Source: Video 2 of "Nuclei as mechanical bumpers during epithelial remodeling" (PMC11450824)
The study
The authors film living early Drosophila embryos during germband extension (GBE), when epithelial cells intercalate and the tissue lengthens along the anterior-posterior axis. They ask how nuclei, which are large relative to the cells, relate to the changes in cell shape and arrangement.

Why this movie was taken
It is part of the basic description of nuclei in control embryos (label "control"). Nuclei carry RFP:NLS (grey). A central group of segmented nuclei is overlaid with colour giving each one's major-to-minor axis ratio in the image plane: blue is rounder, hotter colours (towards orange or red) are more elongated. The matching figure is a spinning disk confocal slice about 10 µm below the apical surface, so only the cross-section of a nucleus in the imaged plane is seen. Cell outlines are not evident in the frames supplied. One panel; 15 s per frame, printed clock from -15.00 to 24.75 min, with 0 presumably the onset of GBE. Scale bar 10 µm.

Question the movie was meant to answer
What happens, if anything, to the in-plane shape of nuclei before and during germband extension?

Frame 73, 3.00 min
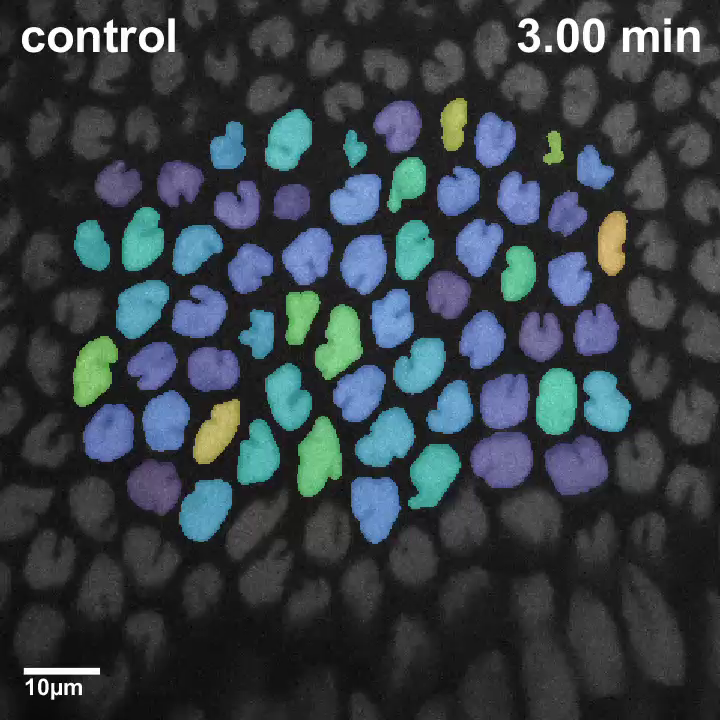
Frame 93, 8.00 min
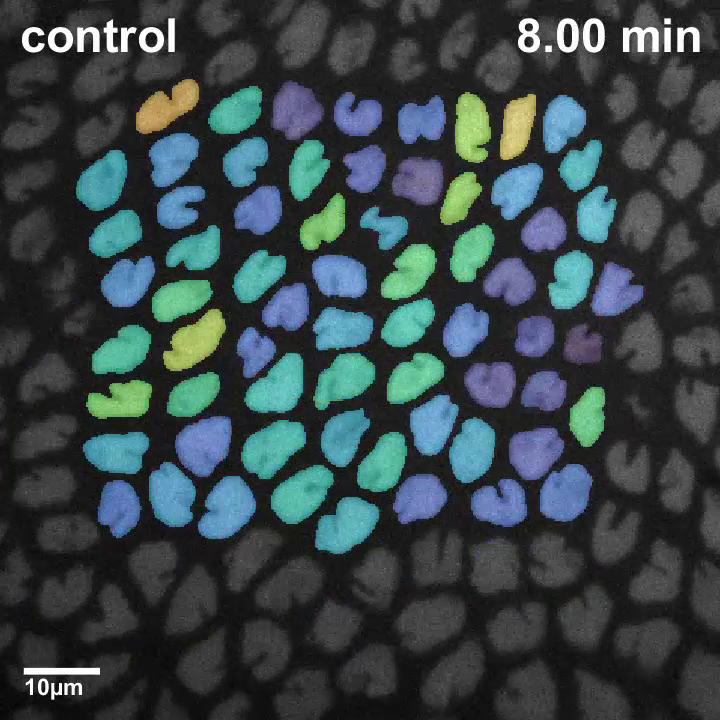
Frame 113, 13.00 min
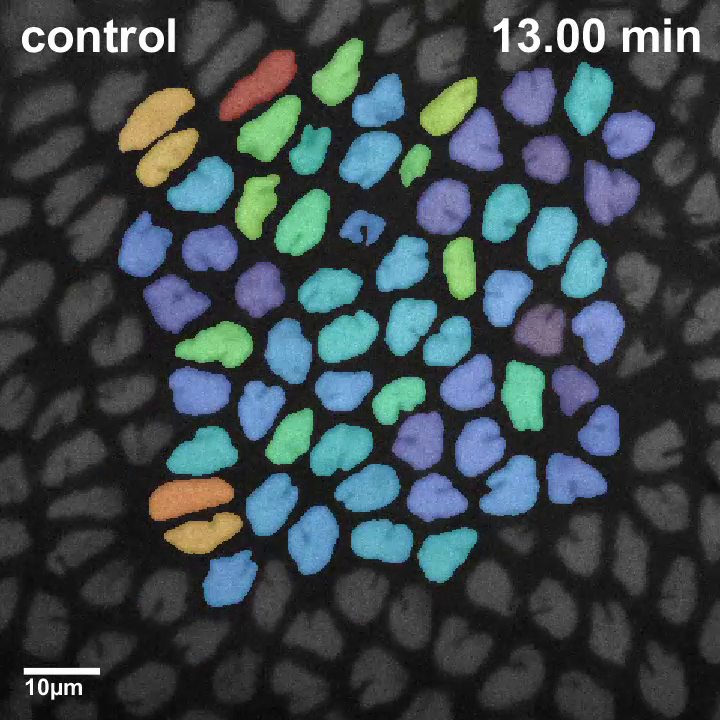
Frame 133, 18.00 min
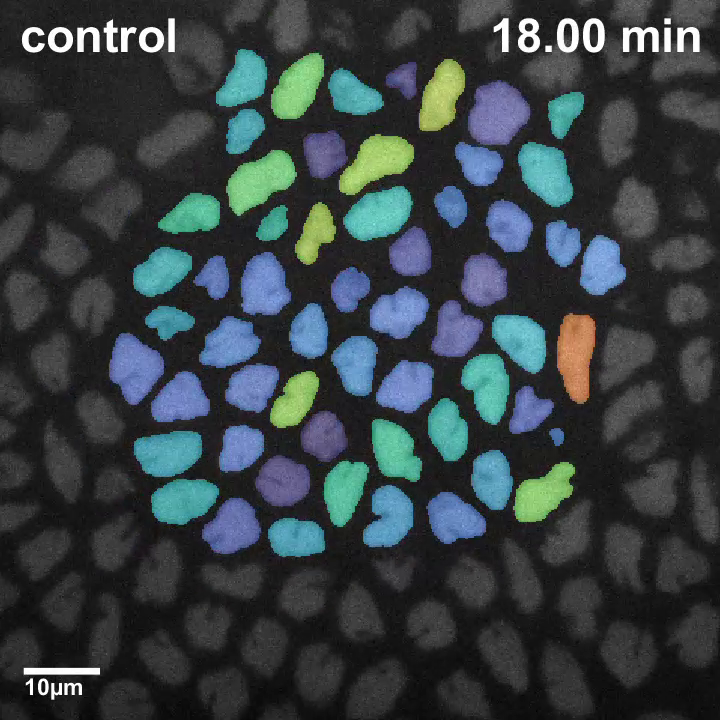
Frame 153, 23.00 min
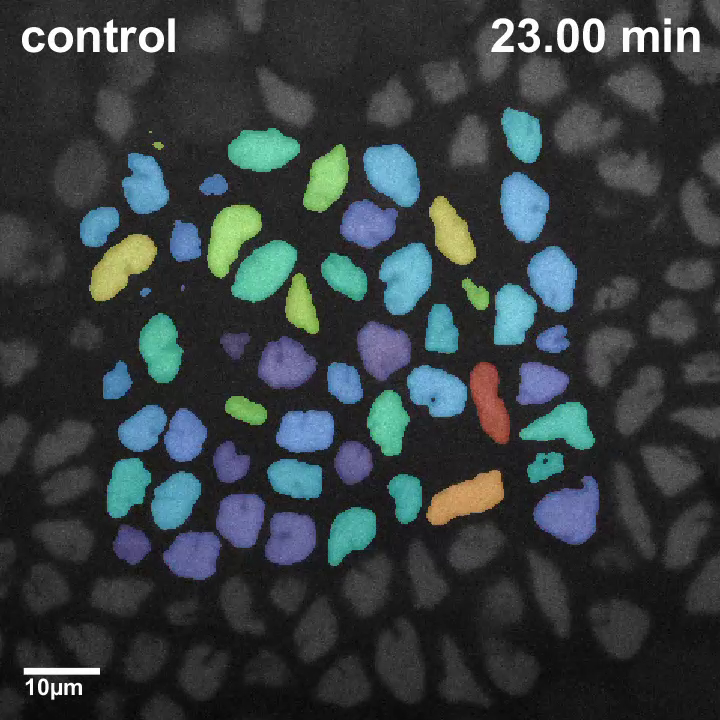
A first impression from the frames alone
Nuclear long axes fan out across the tissue, with stacks of parallel flattened nuclei. Seen: at 11-14.5 min posterior-ventral elongated nuclei lie almost along the presumed body axis, while posterior-dorsal ones lie obliquely, and both sit in stacks with neighbouring long sides parallel. Anterior nuclei at the same time stay compact. So the oblique mean orientation in the notes hides a spatial pattern: direction varies with position, and amplitude falls from posterior to anterior. Posterior midgut invagination is known to pull on the germband from behind. Inference: the nuclei may map a convergent pull or shear toward that region. Dorsoventral squeezing between stacked neighbours is an alternative.

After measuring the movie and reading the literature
Posterior nuclei elongate and turn toward body axis
In one fly embryo, nuclei at the presumed posterior side become somewhat more elongated than anterior ones for a few minutes and turn from the belly-to-back axis toward the head-to-tail axis, probably because they follow the shapes of their cells.

What came out against the finding. The fan described by the first reader, ventral nuclei along the body axis and dorsal ones oblique, is not established: the pooled difference in the posterior is 5 degrees (CI -6 to 14), and only one window with a box drawn round the stack excludes zero. The model I favoured, in which nuclei add later strain to an inherited dorsoventral stretch, failed as proof: set at frame 96 and tested later, it scored 0.58, 0.42 and 0.33 against 0.58, 0.45 and 0.35 for a single constant axis, and below regional means. Another control embryo lacks the growing gradient.

What is seen. At frame 96, 28 of 43 nuclei on the presumed posterior side had an axis ratio above 1.6, against 12 of 51 anterior ones. Later frames lean the same way (23 of 49 against 8 of 44 at frame 113), but allowing for clustering their median differences are borderline, and by frame 140 the order is reversed. Posterior and anterior mean axes differ by 31 degrees over frames 96-123 (CI 22-40), of which 19 were present at the start of extension. Of 17 posterior nuclei elongated at frame 105 and traceable to an early elongated form, 14 turned toward the anteroposterior axis and 1 away; for frame 113, 9 of 10 turned; for frame 100, only 9 of 18. The sets overlap, about half or more of nuclei were lost, and anterior ones are too few to compare. Stacking is what packed elongated objects show.

What is inferred. Nuclei probably follow their cells. This was measured in the two movies with membranes (cos2 0.69-0.87) and is consistent with the paper's own plots, but no membranes are visible in this embryo. Which tissue pulls is untested. The momentary strain axis is a poor predictor, solid rotation is too small, and flow direction does no better than a mean axis in the posterior. Section tilt is unlikely but was not measured in 3D.

Repeatability. 0 of 2 other embryos with deformable nuclei show the full pattern; the colchicine embryo shows part of it.

Status. Figures 1, 2, 6 and S1 were opened; no spatial or orientation map of nuclei was found. Nearest is Lye 2015, which shows posterior cell elongation, with Lye 2024 for the earlier dorsoventral stretch. What remains is a nuclear counterpart in one embryo, of low interest.

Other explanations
1. Direct convergent pull toward the posterior midgut sets the orientation (first reader): about 15%. For: published posterior AP cell elongation that needs endoderm invagination; posterior side more elongated here. Against: the fan is not established; the instantaneous extension axis is about 160-180 or 0-10 deg, not 40, and matches nuclei poorly (cos2 -0.36 to 0.18); the tilt is lower-left to upper-right, opposite to that expected for a dorsal-posterior target (inference). A posterior AP pull feeding through cell shape remains possible.

2. Alignment with flow direction: about 15%. For: posterior cos2 0.73 (105) and 0.64 (113). Against: a single posterior mean axis does slightly better (0.77, 0.70); anterior 0.12 at 113; 0.29 posterior at 123. Velocity direction depends on the frame of reference.

3. Solid rotation of the tissue: under 10%. Net posterior rotation only about -6 to +2 deg against a turn of about 20-40.

4. Oblique section through a curved surface: about 10%. Against: axis ratio v position survives correction for depth colour and area (partial rho -0.23 to -0.34); elongated posterior sections are only slightly larger (39.5 v 36.7 um2). For: 3D tilt was not measured, so not excluded.

5. DV squeezing by stacked neighbours: cannot be separated from cell shape; stacking statistics fit packing.

6. Sampling of a few nuclei in one embryo: real for the fan, and for the gradient after frame 96, given the block-bootstrap CIs.

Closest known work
Nearest: PMC4636290 (Lye 2015, opened by keyword). Same: AP elongation rising to the posterior, clearest 7.5-12.5 min after GBE onset. Differs: apical cells, strain rates, posterior endoderm shown as needed; no nuclei.

PMC11081494 (Lye 2024, opened by keyword). Same: early DV elongation, then loss. Differs: cells; shows the mesoderm is responsible by twist mutants.

PMC11658770 (opened by keyword): whole-embryo cell and tissue deformation maps; no nuclear shape in the passages read.

PMC11450824 (source, opened): nuclei deform with cells; no spatial map found.

PMC12697561 (opened by keyword): nuclear dispersion by microtubules; no planar orientation map found.

PMC12063663: not opened, search opening only, nematic nuclear packing in zebrafish retina.

Left as new: counts of nuclei, rather than cells, turning toward AP and a brief posterior excess of elongated nuclei, in one embryo.

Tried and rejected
Posterior dorsal-ventral fan: not established. Stretch-history model: in-sample gain at 105 did not survive as an advantage over a constant axis, and was below regional means; it also failed anteriorly at 113-119. Instantaneous strain axis: rejected. Solid rotation alone: rejected. Depth or area as the source of the gradient: not supported. Special stacking: not distinguishable from packing. First quadrant strain fit had too small a match radius and was replaced by image-correlation flow. First tracking reached few nuclei; repeated with gap closing and grey nuclei, which can mislink. V4 and V6 AP polarity is uncertain, and strain was not tested there. V9, V10 and the rotating reconstructions were not opened.

